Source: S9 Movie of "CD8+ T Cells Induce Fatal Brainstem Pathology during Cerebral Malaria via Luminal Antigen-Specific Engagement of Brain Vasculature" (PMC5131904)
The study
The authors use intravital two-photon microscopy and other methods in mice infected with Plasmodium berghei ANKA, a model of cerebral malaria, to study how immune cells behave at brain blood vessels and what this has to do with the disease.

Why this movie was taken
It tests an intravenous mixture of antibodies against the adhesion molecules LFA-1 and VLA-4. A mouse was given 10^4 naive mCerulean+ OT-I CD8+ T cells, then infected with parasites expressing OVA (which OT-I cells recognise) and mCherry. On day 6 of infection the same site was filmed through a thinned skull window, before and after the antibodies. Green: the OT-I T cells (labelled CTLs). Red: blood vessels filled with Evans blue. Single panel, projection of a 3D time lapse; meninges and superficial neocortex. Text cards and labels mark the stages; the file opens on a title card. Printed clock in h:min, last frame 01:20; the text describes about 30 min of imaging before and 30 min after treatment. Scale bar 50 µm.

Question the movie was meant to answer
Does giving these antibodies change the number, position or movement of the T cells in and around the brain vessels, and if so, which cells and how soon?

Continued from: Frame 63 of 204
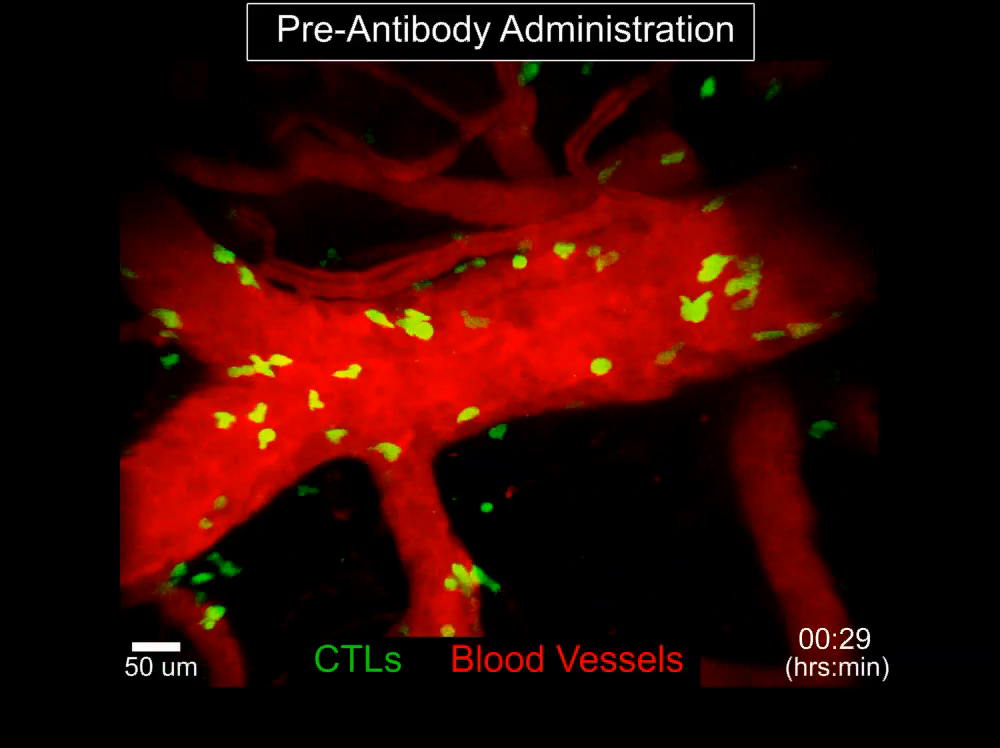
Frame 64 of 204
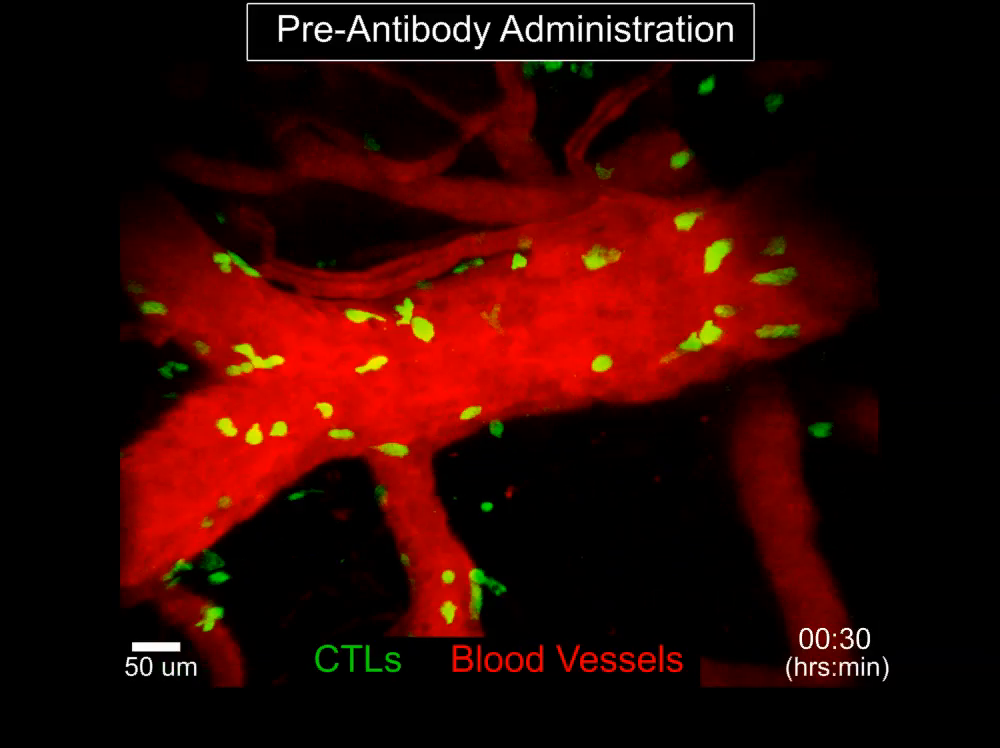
At 30 minutes, the CTLs remain attached and motile in about the same number (roughly 60), so the population facing the antibody is not already draining away. On the broad vessel, the tight clump separates within a minute into several distinct cells, so its contacts were brief and at least not all its members were in stable, antigen-driven conjugates. Nearby, one CTL shifts nearly 20 µm with a thin tail behind it, while a cell at the branch mouth tapers the other way. Their probable uropods point in opposite directions, again arguing against flow setting polarity.

The nearer-branch group also comes apart: a rounded and an angular cell still overlie the plasma, one CTL stretches along the margin and another extends beyond the dye. This strengthens the case that some are perivascular, though I see no crossing. On the broad vessel, the isolated oval cell, the rounded cell and the dim lower-margin pair hold place, and so does the round extravascular cell outside it, giving useful fixed references on both sides of the wall.

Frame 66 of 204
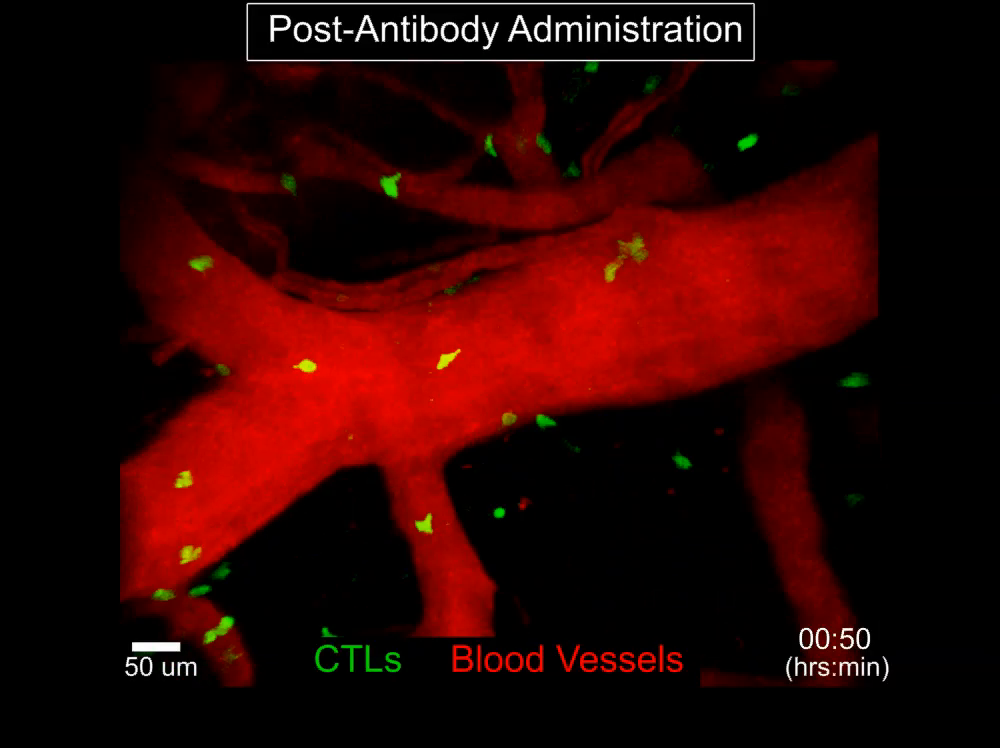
The brain vessels have lost most of their attached OT-I CTLs, as expected if LFA-1 and VLA-4 must keep binding to hold cells against flow. Nothing is shown between 00:30 and 00:50, so the loss took at most 20 minutes, but I cannot see cells detach. About 40 CTLs overlay the broad vessel before and about 9 remain, against a total that stayed near 60 throughout baseline. The long-anchored oval and rounded cells and the dim lower-margin pair are no longer in place, so even arrest that had lasted most or all of the baseline probably depended on these integrins.

CTLs off the plasma dye are preserved, about 16 compared with 17 before: the small round cell keeps its place, and others remain in the tissue and beside the small lower vessel. Those still overlying the dye may be perivascular. The nearer-branch group is reduced to one cell, however, so some members I judged perivascular may have been luminal or simply moved away.

The dark, dye-excluding spots that mottled the broad vessel have also become about half as dense, and its scalloped margin is now smooth, probably because unlabelled leukocytes left the wall too. Imaged depth seems to have shifted, which might hide some cells, but more of the vessel is visible, not less.

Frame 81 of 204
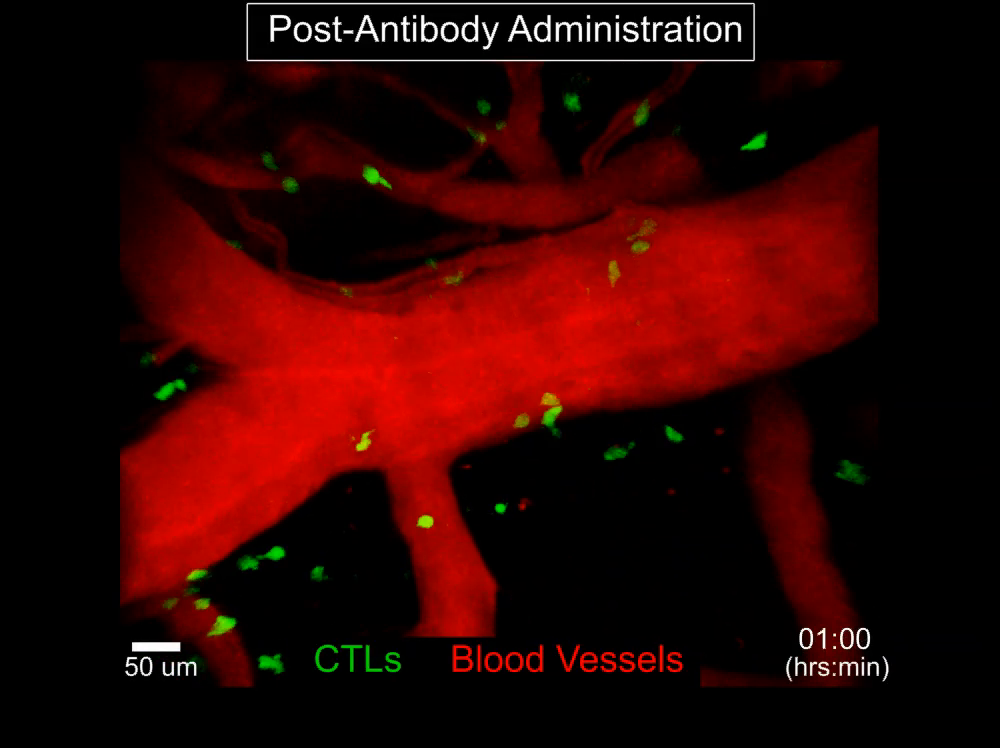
The CTLs that remain after the antibody are probably mostly those that do not depend on luminal integrin bonds, and many stay motile. About 30 cells are in the site throughout, so the big loss was over before 00:50.

A few late losses continue on the broad vessel. A rounded cell with a short tail is gone within one minute, by 00:51. A second, on the vessel's lower arm, shifts slightly, shrinks in outline by 00:52 and is missing by 00:53. A third, on the upper arm, holds its place until 00:54 and is missing by 00:55. Such abrupt disappearance fits luminal cells finally letting go, though I do not see detachment and a move out of the imaged depth is possible. Another cell near the lower margin instead crawls off the dye and joins the group beside the small lower vessel. I see no renewed accumulation on the wall, as expected if circulating CTLs cannot attach either.

One remaining CTL over the vessel crawls steadily, about 120 µm in 10 minutes, and is probably on the outer surface. The nearer-branch cell stays put, changing shape and rounding up. Off the dye, CTLs spread into the tissue from the small lower vessel and others appear in the fork, while the small round cell holds place. Migration there probably needs little LFA-1 or VLA-4, or the antibody reaches it poorly.

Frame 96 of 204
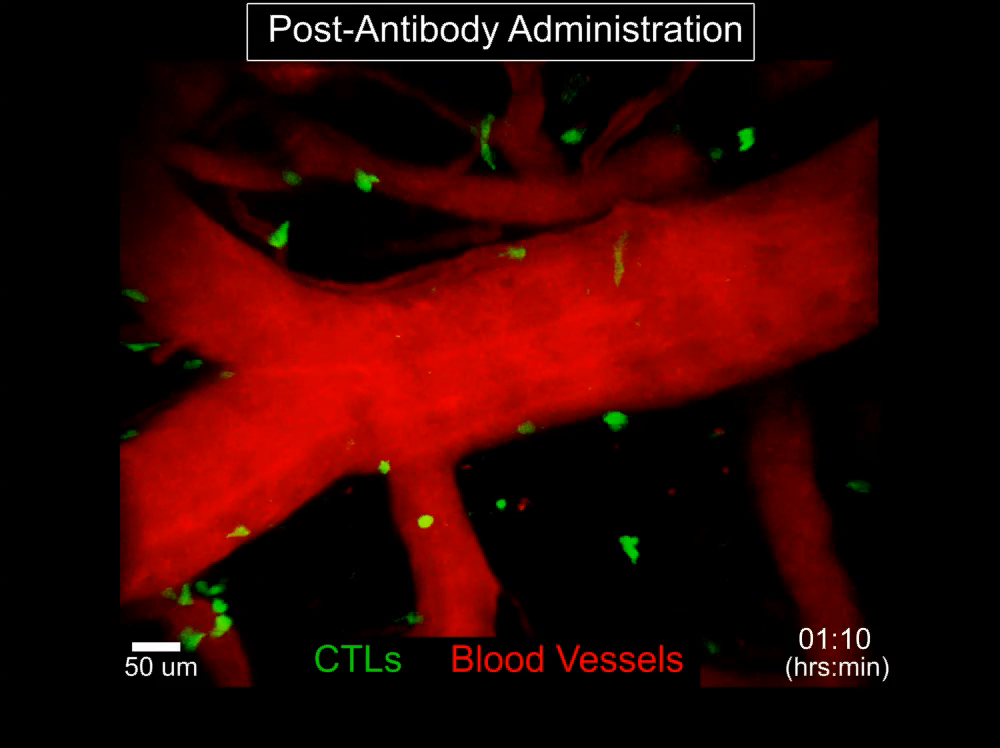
Twenty minutes into post-antibody imaging, the roughly 30 surviving CTLs are a stable, motile population, so the treatment has probably removed luminal attachment without stopping migration. One CTL appears to move from the broad vessel's lower margin onto its face by 01:03, return by 01:05 and lie beyond the dye edge by 01:10. Another climbs onto the vessel from the lower-corner group, and one leaves an upper branch for the dark tissue. Slow, two-way passage across the dye boundary fits cells patrolling the outer wall better than crossing it, though I cannot confirm depth.

The spread from the small lower vessel that I described was not one-way: CTLs in the tissue stretch out in file toward it by 01:07 and gather around it, perhaps drawn by chemokine or antigen. Near the upper margin, a dim CTL disappears by 01:05 and a neighbour fades by 01:10, through late detachment or a change of depth. The wide wall is not refilled, so adhesion from blood probably remains blocked. The round nearer-branch and extravascular cells stay fixed, so not all survivors migrate.

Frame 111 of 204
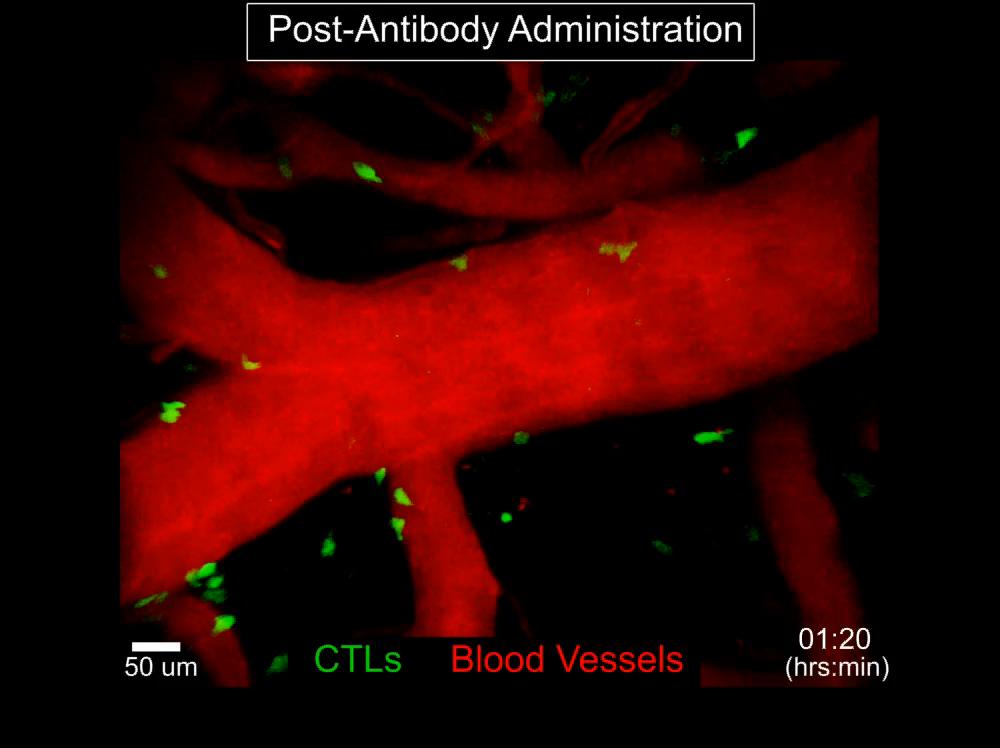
Half an hour into post-antibody imaging, the OT-I CTLs left at this site still number about 30 and are still motile. This supports the idea that LFA-1/VLA-4 blockade strips luminal cells but spares migration outside the flow.

A CTL in the lower tissue covers roughly 140 µm in 10 minutes with a trailing, probably uropod-like tail, as fast as many cells before treatment. Another appears to leave the dark fork, pass onto the broad vessel and crawl across its arm, which fits patrol of the outer wall, although projection cannot exclude entry. One at the vessel's lower margin dims over about 3 minutes, more like moving out of depth than sudden detachment.

I called the round nearer-branch cell fixed, but it becomes irregular by 01:17 and shifts toward the margin as a second CTL crawls up the branch, so its arrest was temporary; contact may have prompted it, but I see no proof. The small extravascular cell, almost still until now, also creeps about 15 µm while a dye-bright spot beside it stays fixed, so the movement is its own and it is probably resting or tethered rather than dead. The broad wall is still not refilled, so new adhesion probably remains blocked.

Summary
By day 6, OT-I CTLs have accumulated at the brain surface, mostly over a broad vein. Known ligands for their LFA-1 and VLA-4 are endothelial ICAM-1 and VCAM-1. From 00:00 to 00:30 about 60 cells stay in the site, but most individuals keep moving. They crawl typically about 10 µm per minute, the fastest above 30, in opposing directions, and pause, meet and part. A few stay anchored: an oval and a rounded cell for the full 30 minutes, and a dim pair for about half of it. The attached population is therefore steady although most attachments are not.

After the unfilmed treatment interval (00:30–00:50), cells over the broad vein fall from about 40 to about 9, including all those anchored cells. Three more vanish by 00:55, and by 01:20 the wall has not refilled. About 30 CTLs persist, mainly beside vessels or in tissue, where the number off the plasma dye is unchanged (about 17), and many still crawl. The simplest reading is that luminal cells need continuous integrin binding against flow, whereas extravascular cells do not need it to stay. That fits the view that many immune cells can move through tissue with little integrin help (PMC10232366).

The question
The movie answers partly. Number: after antibody the CTLs roughly halve (frames 64 and 66), following a steady baseline (frames 19–64). A companion recording of untreated brain vessels in the same study shows no such decline over nearly an hour. Position: the loss is concentrated over the broad vein, which loses about 80%, while cells off the plasma dye keep their number (frames 66–111). Movement: survivors are not paralysed, and the fastest still cover 12–14 µm per minute over 10 minutes. Typical steps are shorter, though: off the dye, from about 11–14 to 7–8 µm per minute. Blockade may slow these cells, or a different mix of cells may be left; minute-to-minute matching in a projection is approximate. Timing: most loss occurs within 20 minutes, with a few late losses by 00:55. Detachment itself is not shown, the projection cannot prove who was luminal, imaged depth shifted, and there is no control antibody. The movie also cannot separate LFA-1 from VLA-4, or show disease outcome.

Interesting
1. Dark, dye-excluding spots on the vein fall to about half their density by 00:50 and mostly lower still by 01:20, and the vein's ragged margin becomes smooth (frames 33, 64, 111). Unlabelled leukocytes, such as monocytes or other T cells, may also have been released. Moderate confidence, because depth changed. Label CD45 and Ly6C, and repeat with isotype antibody and fixed depth.

2. Small spots in the vessel/parasite emission range lie in the tissue. The clearest brightens gradually between about 00:09 and 00:30 and then keeps its place to 01:20, while the small round CTL beside it creeps about 15 µm after 01:10 (frames 33, 64, 111). The spots could be phagocytes that took up leaked Evans blue, or mCherry parasite material; the early brightening could also be a depth shift. Low confidence. Image without Evans blue, in CX3CR1-GFP mice, and stain for parasite antigen.

3. CTLs keep gathering beside the small lower vessel before and after antibody, although members exchange (frames 19–111). It may be a perivascular niche with antigen-presenting cells or chemokine, independent of these integrins. In other work on this model, perivascular CD8 T cells form stable contacts with CX3CR1-positive cells (PMC4643016). Moderate confidence in the gathering, low in its cause. Image CD11c reporter mice, compare antigen-nonspecific CTLs, and block MHC class I or CXCR3.

